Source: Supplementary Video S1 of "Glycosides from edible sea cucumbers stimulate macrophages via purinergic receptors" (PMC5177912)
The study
The authors take peritoneal macrophages from BALB/c mice and ask how cucumarioside A2-2 (CA2-2), a triterpene glycoside from the edible sea cucumber Cucumaria japonica, acts on them, using calcium imaging, patch-clamp, receptor blockers, antibodies, siRNA and modelling.

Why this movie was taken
It is part of the basic calcium imaging of a macrophage monolayer on a coverslip. Cells are loaded with Fura-2/AM, a calcium dye excited at 340 and 380 nm; the paper reports data as the 340/380 ratio, which rises with cytoplasmic calcium. The frames are in false colour; no colour key is given, so which colours mean high calcium is not stated. One panel, perfused on a Zeiss Observer Z1 at room temperature. Additions in order: ATP (100 µM), ATP (100 µM), CA2-2 (100 nM). The stopwatch at upper right gives the time and marks applications and washes; it runs from 00:01 to 07:26 (read as min:s), 381 frames, about 1.2 s apart on average. Scale bar 50 µm.

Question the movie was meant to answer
Does the calcium signal in the cells change after each addition, in which cells, and how does it develop over time?

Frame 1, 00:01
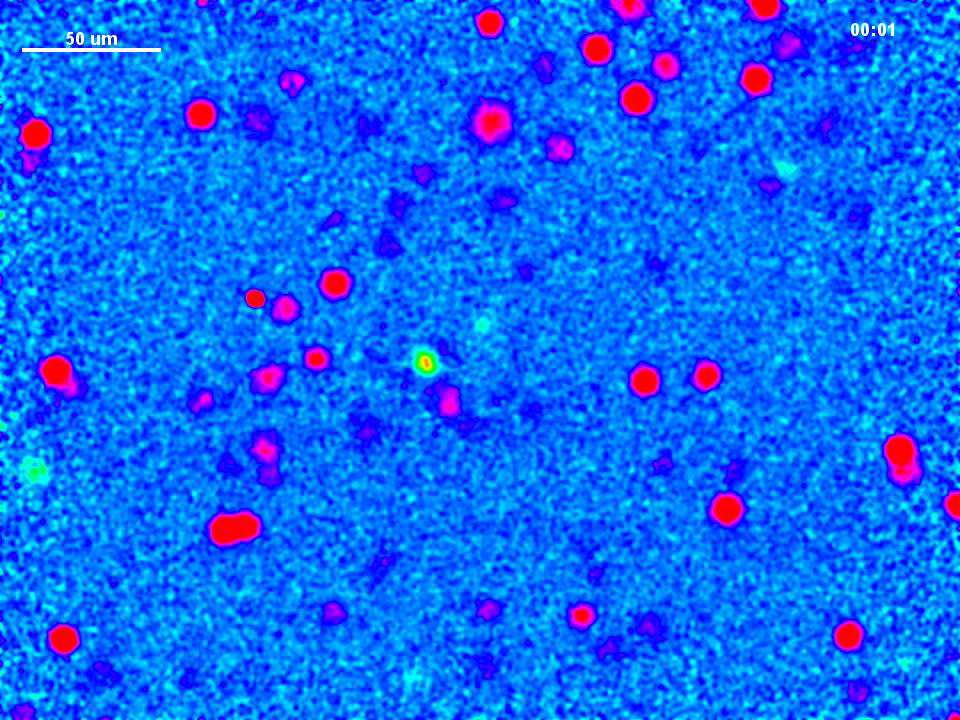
These are mouse peritoneal macrophages, sentinel phagocytes that read extracellular ATP as a sign of cell damage. At rest, pumps in the plasma membrane and endoplasmic reticulum keep cytosolic calcium near 100 nM, far below the level outside. In macrophages generally, ATP opens P2X channels, which let calcium in, and activates P2Y receptors, which can release it from the endoplasmic reticulum through phospholipase C and IP3; the pumps then restore the low level. Two ATP doses will test whether these cells respond and can respond again. CA2-2 then asks whether a membrane-active glycoside raises calcium too, and in which cells.

No addition is marked yet, so this is the baseline. Scattered rounded macrophages about 10 µm across, some touching in pairs, share one end of the Fura-2 display. This is probably the low-calcium resting state, because most unstimulated cells should be there. Fainter cells deviate the same way but less, perhaps because they hold less dye or are thinner or out of focus. A small cell near the centre and a fainter patch at the left edge deviate the opposite way, possibly already calcium-loaded or damaged. Without a key, that direction remains a guess until ATP shows which way a response runs.

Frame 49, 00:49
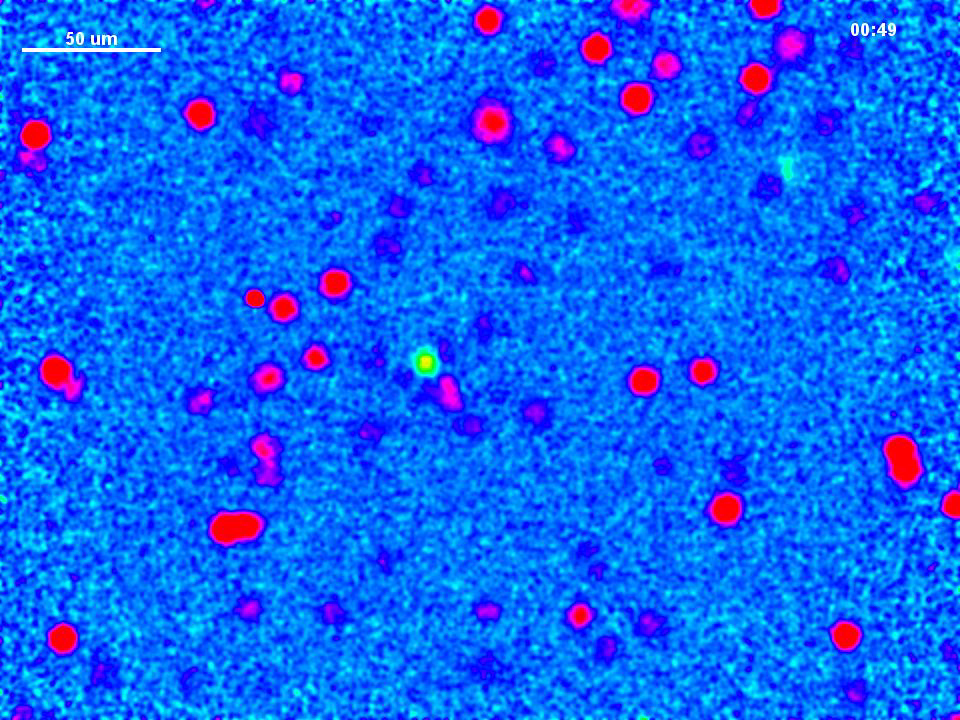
The macrophages are still at rest: no addition is marked by 00:49, and most strongly displayed cells hold the same Fura-2 level throughout. Such steadiness suggests that calcium leak and pump extrusion are balanced, with no field-wide calcium wave and little sign of dye loss or bleaching. This makes a usable baseline for ATP.

A few cells do drift individually. One macrophage beside the small, strongly displayed cell left of centre weakens toward background by about 00:17–00:19, then recovers past its starting level. The weaker partner in the right-hand pair strengthens until it matches its neighbour. These could be spontaneous calcium fluctuations, but cells settling or shifting in focus would look similar.

About half a dozen faint cells move toward the majority side during the first 20 to 40 seconds. One just above and to the right of the small central cell starts on the opposite side and crosses background in place within seconds. Focus alone should not carry a cell from one side to the other, so a calcium change is more likely there. The left-edge patch loses about two-thirds of its deviation, drifting the same way, perhaps as a cell settling after handling. The small central cell keeps its opposite deviation, so it is probably in a lasting different state.

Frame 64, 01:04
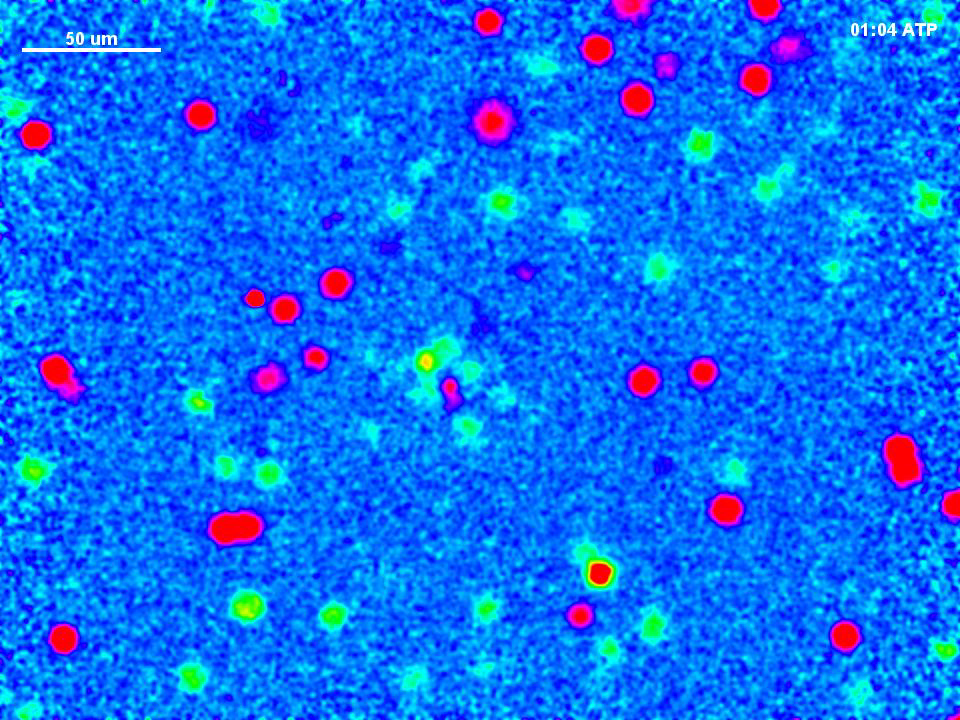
The macrophages answer ATP within about three seconds. ATP is marked at 01:01, and by 01:04 dozens of faint cells across the field have flipped past background to the opposite end of the Fura-2 display, which must be the high-calcium direction. The speed fits P2X entry, P2Y-driven store release or both; this movie cannot separate them. One cell right of centre rose by 00:59, before the mark, either spontaneously or because ATP arrived early.

Response size varies: one cell in the lower field reaches the high extreme, many rise modestly, and a few faint cells have not yet changed, perhaps reflecting receptor number or dye load.

Most strongly displayed round cells do not move, so my earlier choice of them as typical resting macrophages looks wrong; the faint cells are better candidates. The round cells may be non-responsive, dead or another peritoneal type, or pinned at the display limit, hiding a rise. The small central cell's opposite deviation now does suggest high resting calcium.

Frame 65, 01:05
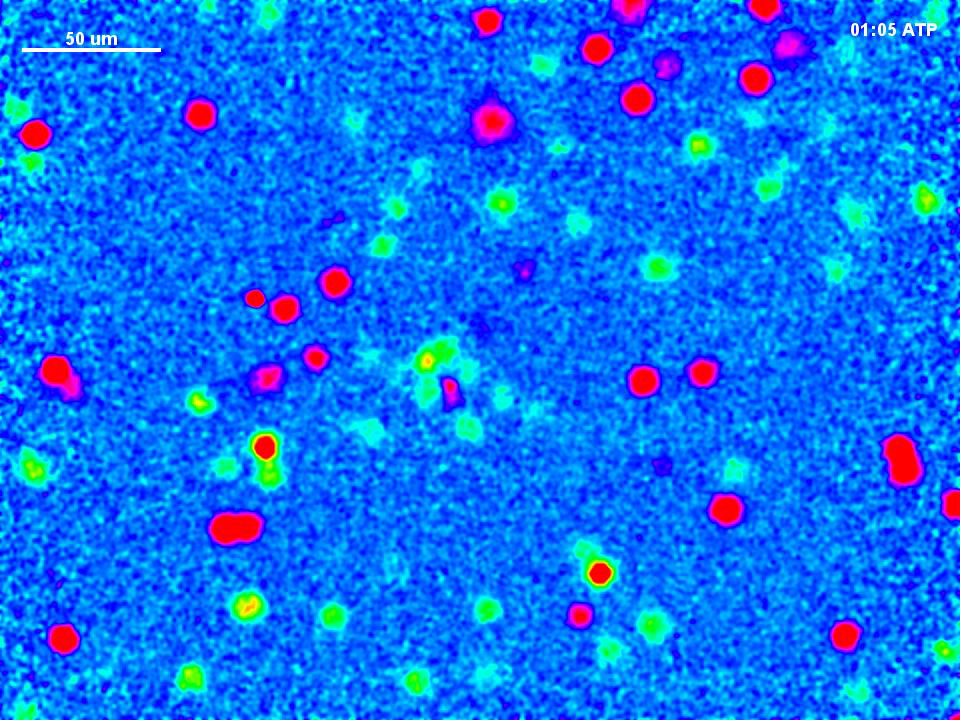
The ATP response is still building: more macrophages join while early responders hold or climb, and none has clearly recovered. The most striking is a cell in the left-centre field, almost indistinguishable from background at 01:04, that reaches the high-calcium extreme within about a second. Its touching neighbour, already responding, rises only modestly. A delayed, near all-or-none jump fits regenerative IP3-driven store release crossing a threshold, although strong P2X entry or a cell drifting in could look alike.

One cell left of the midline, slightly below background at 01:04, has now crossed to the high side, and another near the lower edge also strengthens. These laggards support the earlier idea that unchanged faint cells were simply late, probably through differences in ATP arrival or receptor coupling. A few small low-side cells still have not switched. The strongly displayed round cells also stay unchanged, so they remain either non-responders or pinned at the display limit.

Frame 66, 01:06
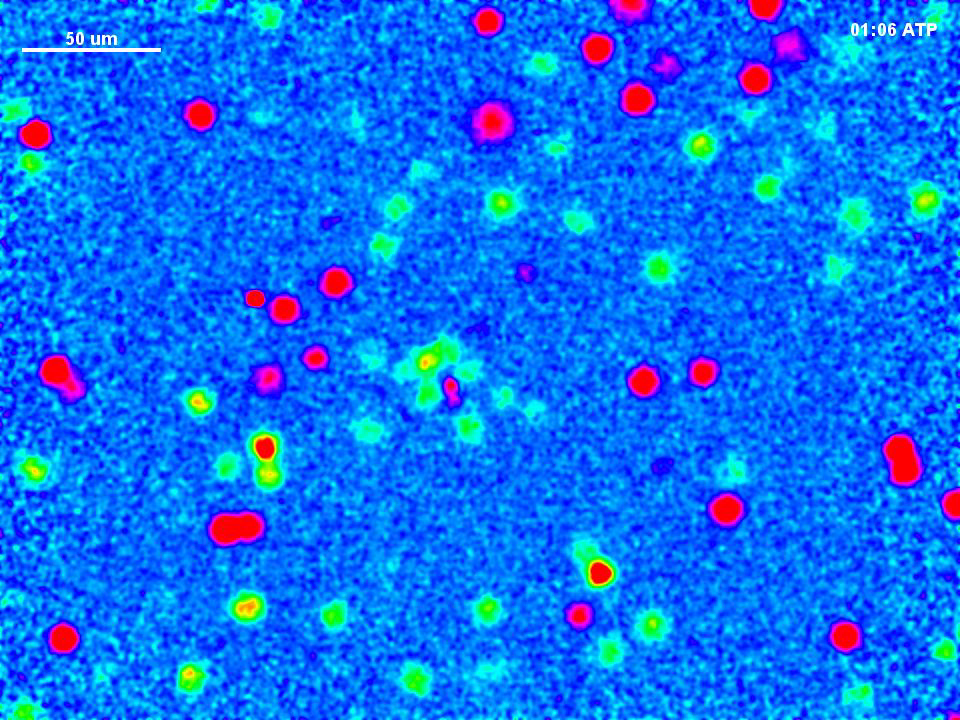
The macrophages are still climbing on ATP, but the rise is now mostly graded, with calcium entry or release still outpacing the pumps and no clear recovery yet. Over about a second, several early responders in the left and lower-left field step higher at their centres, while the two cells already at the high extreme stay there, where the display can no longer show a further rise.

The lower partner of the touching pair in the left-centre field also edges upward. Isolated cells rise by a similar amount, so its own purinergic receptors are explanation enough; calcium or IP3 passing from its neighbour is not needed. No other cell makes the sudden full-scale jump seen a second ago, so that behaviour is uncommon so far and probably reflects a particularly sensitive cell.

The strongly displayed round cells and a few small low-side cells remain unchanged about five seconds after the ATP mark. Simple lateness is becoming less likely for them, though a rise pinned beyond the display limit is still possible in the round cells.

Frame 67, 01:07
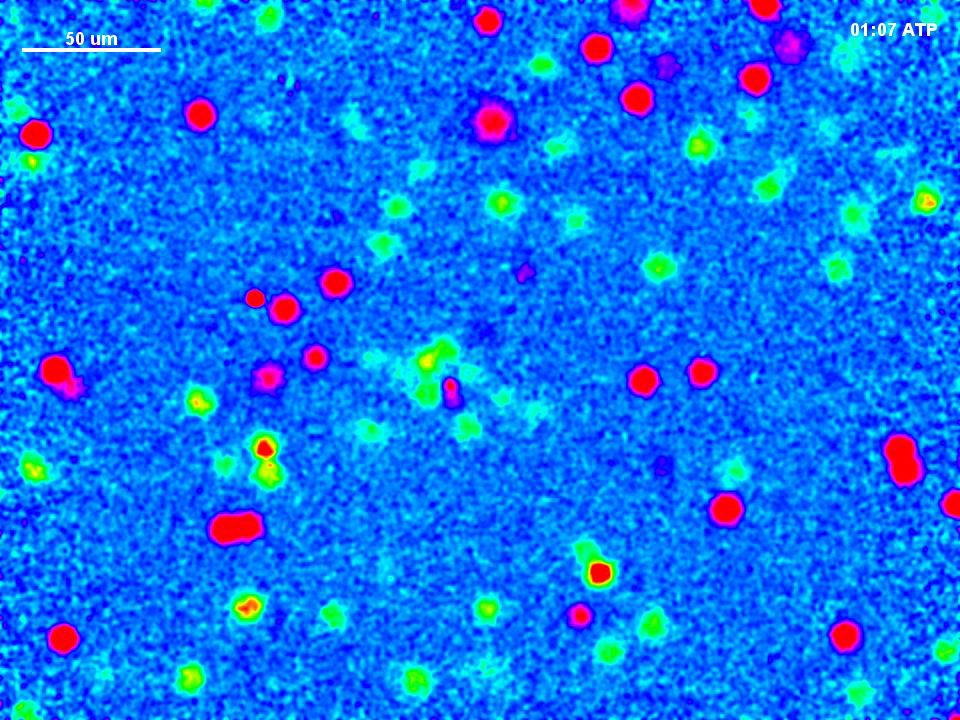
The ATP response is reaching its crest, and the macrophages are no longer moving together: in some, calcium influx or release still outpaces the pumps, while in others the two are close to balance. In the upper right, a modest responder climbs clearly and the cell nearest the right edge steps higher at its centre. One bright responder in the lower left also gains. These later risers probably differ in ATP arrival or receptor coupling.

By contrast, the left-centre cell that jumped to the high extreme keeps only a smaller saturated core, and a few other early responders slip slightly. This may be the first calcium clearance by plasma-membrane and store pumps, but one small step is too little to call recovery.

Most strongly displayed round cells stay fixed. A few weaker low-side cells near the top edge fade toward background, the direction of rising calcium. The clearest, in the upper right, had begun to fade by about 00:59, before the ATP mark, so a spontaneous calcium change or focus drift explains it at least as well as a weak, slow ATP response.

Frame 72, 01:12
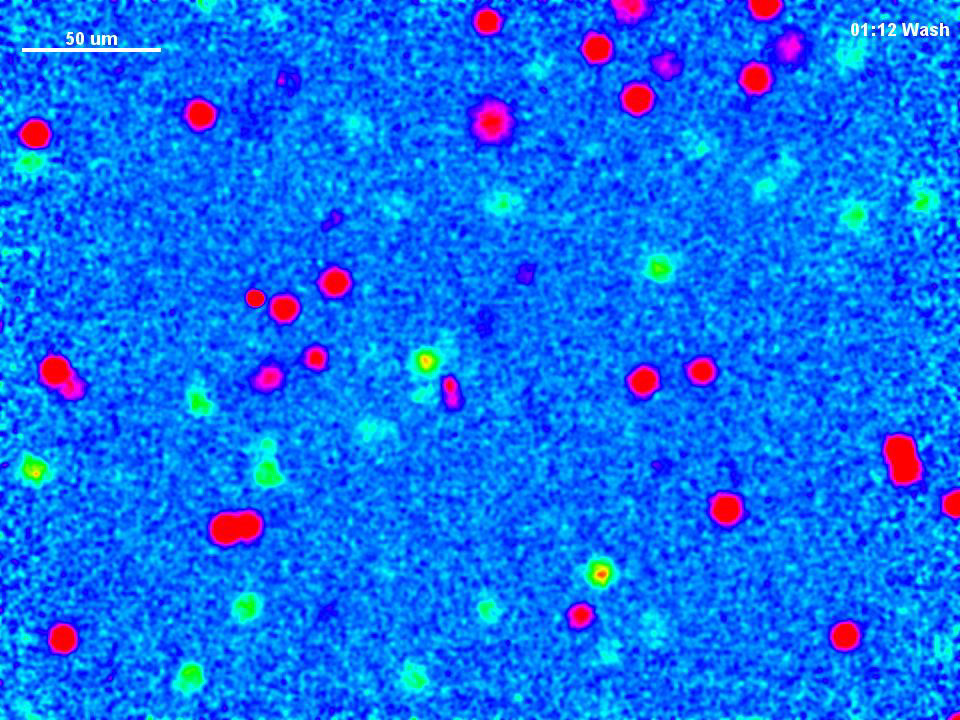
The macrophages are now clearing calcium: with the wash marked from 01:08, pumps outpace entry or release, and most modest responders sink close to background by 01:12. A few fall below it, as in the upper left, consistent with a return to the resting side. Some had begun slipping before the mark, so ATP removal, receptor desensitisation or exhausted store release could each end the signal.

Recovery is not synchronous. The left-centre cell that jumped last also falls fastest, losing its extreme signal by 01:09 and nearly reaching background, while its touching partner stays moderately raised. Such a brief spike fits self-terminating store release and suggests the pair regulate calcium largely independently. The lower-field responder stays at the extreme until about 01:11, perhaps because its true peak lay beyond the display limit. One central cell barely declines, probably the one with high resting calcium.

A weak low-side cell near the top deepens again, supporting a small, reversible ATP response. The round cells still do not move.

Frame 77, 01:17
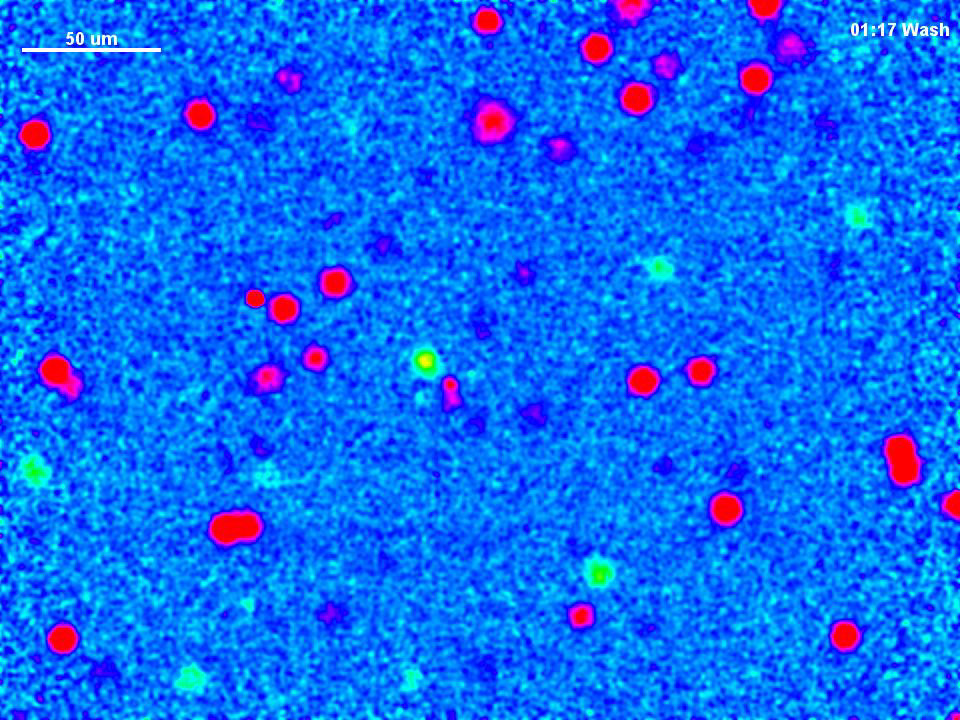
The macrophages are still restoring resting calcium five to nine seconds after the wash mark. The typical responder held about 56% of its ATP rise at 01:12 and about 29% at 01:17, so most of the load is gone but the return is not complete. Pumps in the plasma membrane and endoplasmic reticulum probably do this once receptor drive falls. Moderate responders fade into background, and about a dozen faint cells emerge on the low-calcium side; one just right of the large round cell near the top deepens steadily from 01:13. They are not newly arriving cells, since a recovering cell vanishes only while its ratio matches background. This strengthens the view that faint low-side cells are the resting, ATP-sensitive macrophages.

Clearance still varies. The left-centre cell that spiked has passed below background, while its touching partner remains slightly raised, again suggesting independent regulation. The lower-field and left-edge responders lose their cores but stay elevated, as expected after larger loads. The central cell declines only slightly, fitting a high resting level with a small ATP response on top. The round cells remain fixed.

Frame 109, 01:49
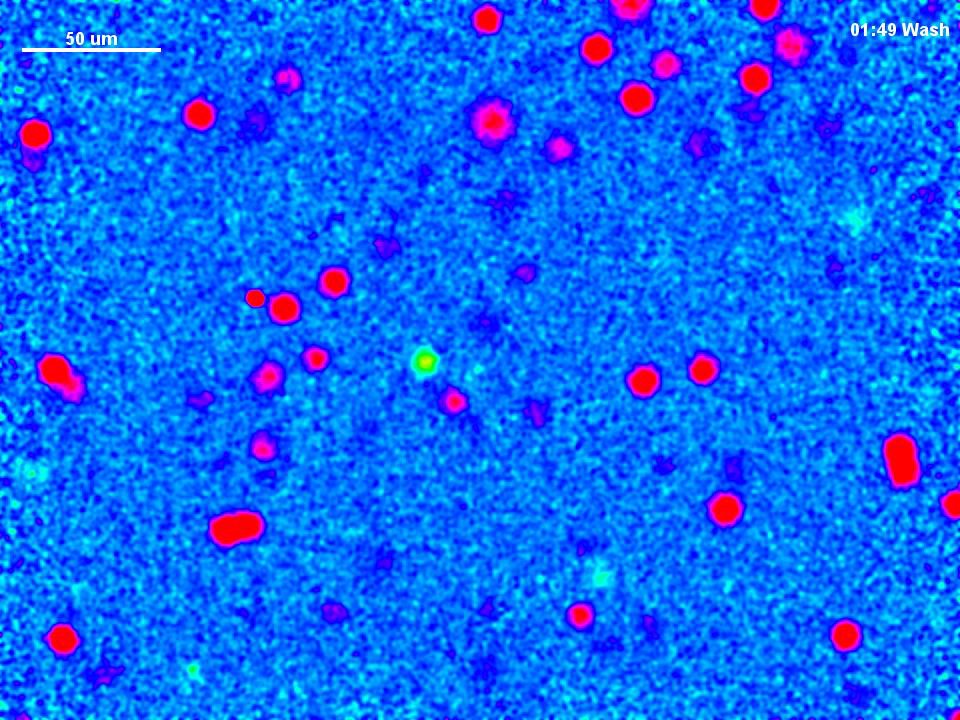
The macrophages finish clearing most of the ATP-evoked calcium in a slower tail: most of the correction comes by about 01:33, then the field nearly levels off. Pumps remove the last excess more gradually as calcium nears rest, and larger loads take longer. The lower-field responder loses most of its signal by 01:28, while the left-edge and lower-left cells fade over the full interval. The typical responder levels off with about 15% of its rise remaining, and some two dozen sit slightly above their pre-ATP level. Cells that ignored ATP mostly do not share this offset, so a small residual calcium excess is likely.

The left-centre cell that spiked keeps deepening on the low-calcium side until about 01:33, then holds close to its pre-ATP level, while its partner crosses slightly below background by 01:22. This fits a return to rest rather than pump undershoot. More low-side cells also emerge, including one beneath the left-edge round cell.

The central cell stays high with only a slight decline, fitting altered resting calcium. The strongly displayed round cells mostly remain fixed. One faint cell just above and to the right of the central cell, which barely responded to ATP, drifts up to background by about 01:27–01:35 and sinks again by 01:49, a slow and probably spontaneous rise. Otherwise the wash brings no common rise, leaving a usable baseline for the second ATP dose.

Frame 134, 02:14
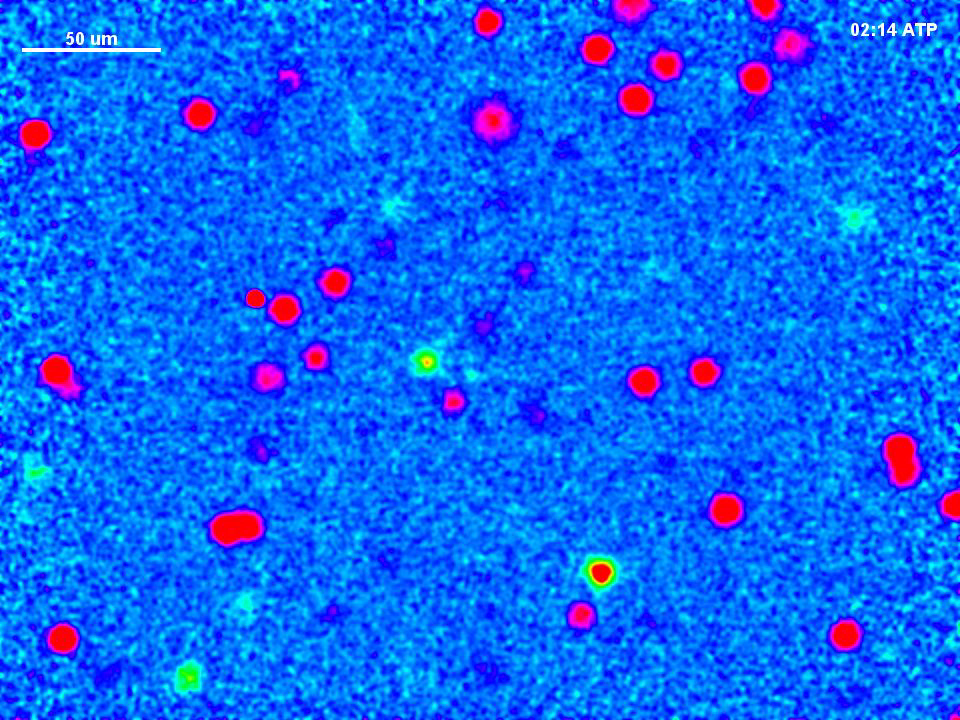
The macrophages respond to ATP again, so about a minute of wash has left their receptors, and any stores they use, at least partly ready. Until 02:10 most cells hold steady, which favours true rest over pump undershoot. The lower-field, right-edge and left-edge responders keep a slight excess.

By 02:14, one second after the new ATP mark, the lower-field cell is back at the high-calcium extreme and the lower-left responder rises strongly. The lower-field cell was also the first to the extreme with dose one, suggesting lasting cell-specific sensitivity, perhaps from receptor number. The left-centre cell that spiked last time has so far only faded toward background, as have many low-side cells. Fewer have crossed to the high side than at 01:04, but that frame came three seconds after its mark, so desensitisation cannot be judged yet.

The large round cells stay fixed, though a few weaker low-side ones lose some strength. One in the upper right instead deepened before ATP, by calcium decline or focus drift.

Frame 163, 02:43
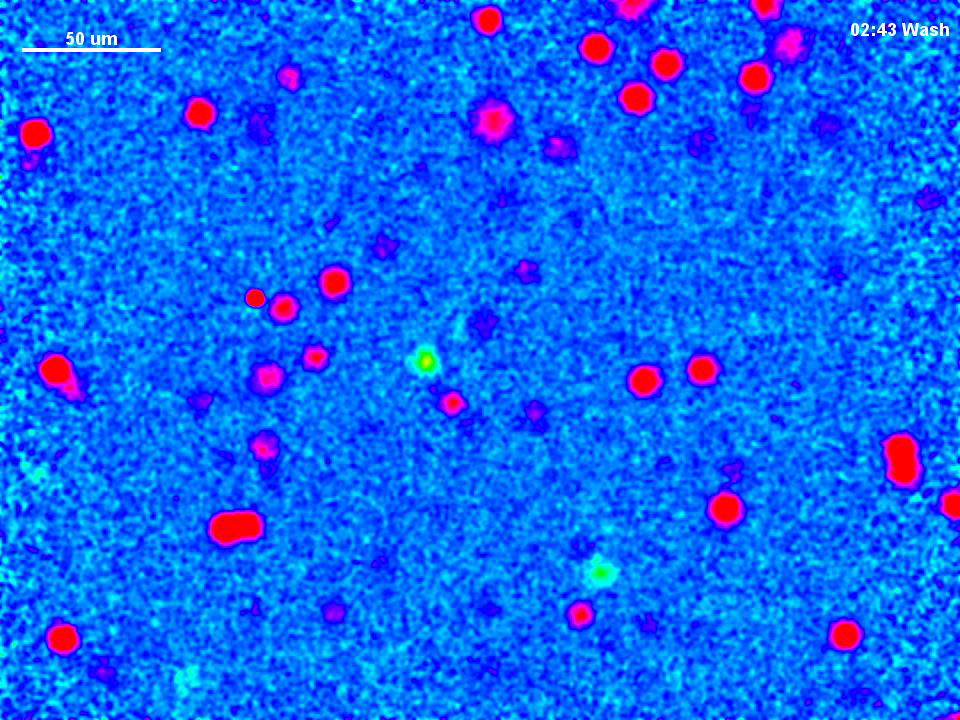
The macrophages complete a second ATP transient, so receptor signalling has recovered in most, though not all, and the pumps clear the load again. The crest comes at about 02:16, when roughly 40 faint cells are on the high-calcium side and the wash is just marked. The smaller number at 02:14 therefore reflected timing. The typical rise is about three-quarters of the first; partial desensitisation could explain that, but so could the shorter marked application, about three seconds instead of seven.

A few cells fall far short. The left-centre cell that spiked to the extreme with dose one now rises only slightly and never crosses background, and a cell left of the midline barely moves. Emptied stores, desensitised receptors or a failure to reach a release threshold in the shorter pulse would each fit. The touching partner still rises well, so the loss belongs to the cell, not the place.

Most clearance is done by 02:24. The lower-field cell has lost its extreme signal and keeps a small excess. The cell beneath the left-edge round cell crosses from the high side at 02:19 to the low side by 02:29, then deepens.

The large round cells mostly stay fixed. By 02:43 the one beside the small, strongly displayed cell weakens, as it did before any ATP, while its neighbours do not. That suggests a spontaneous calcium rise, though local focus drift is possible.

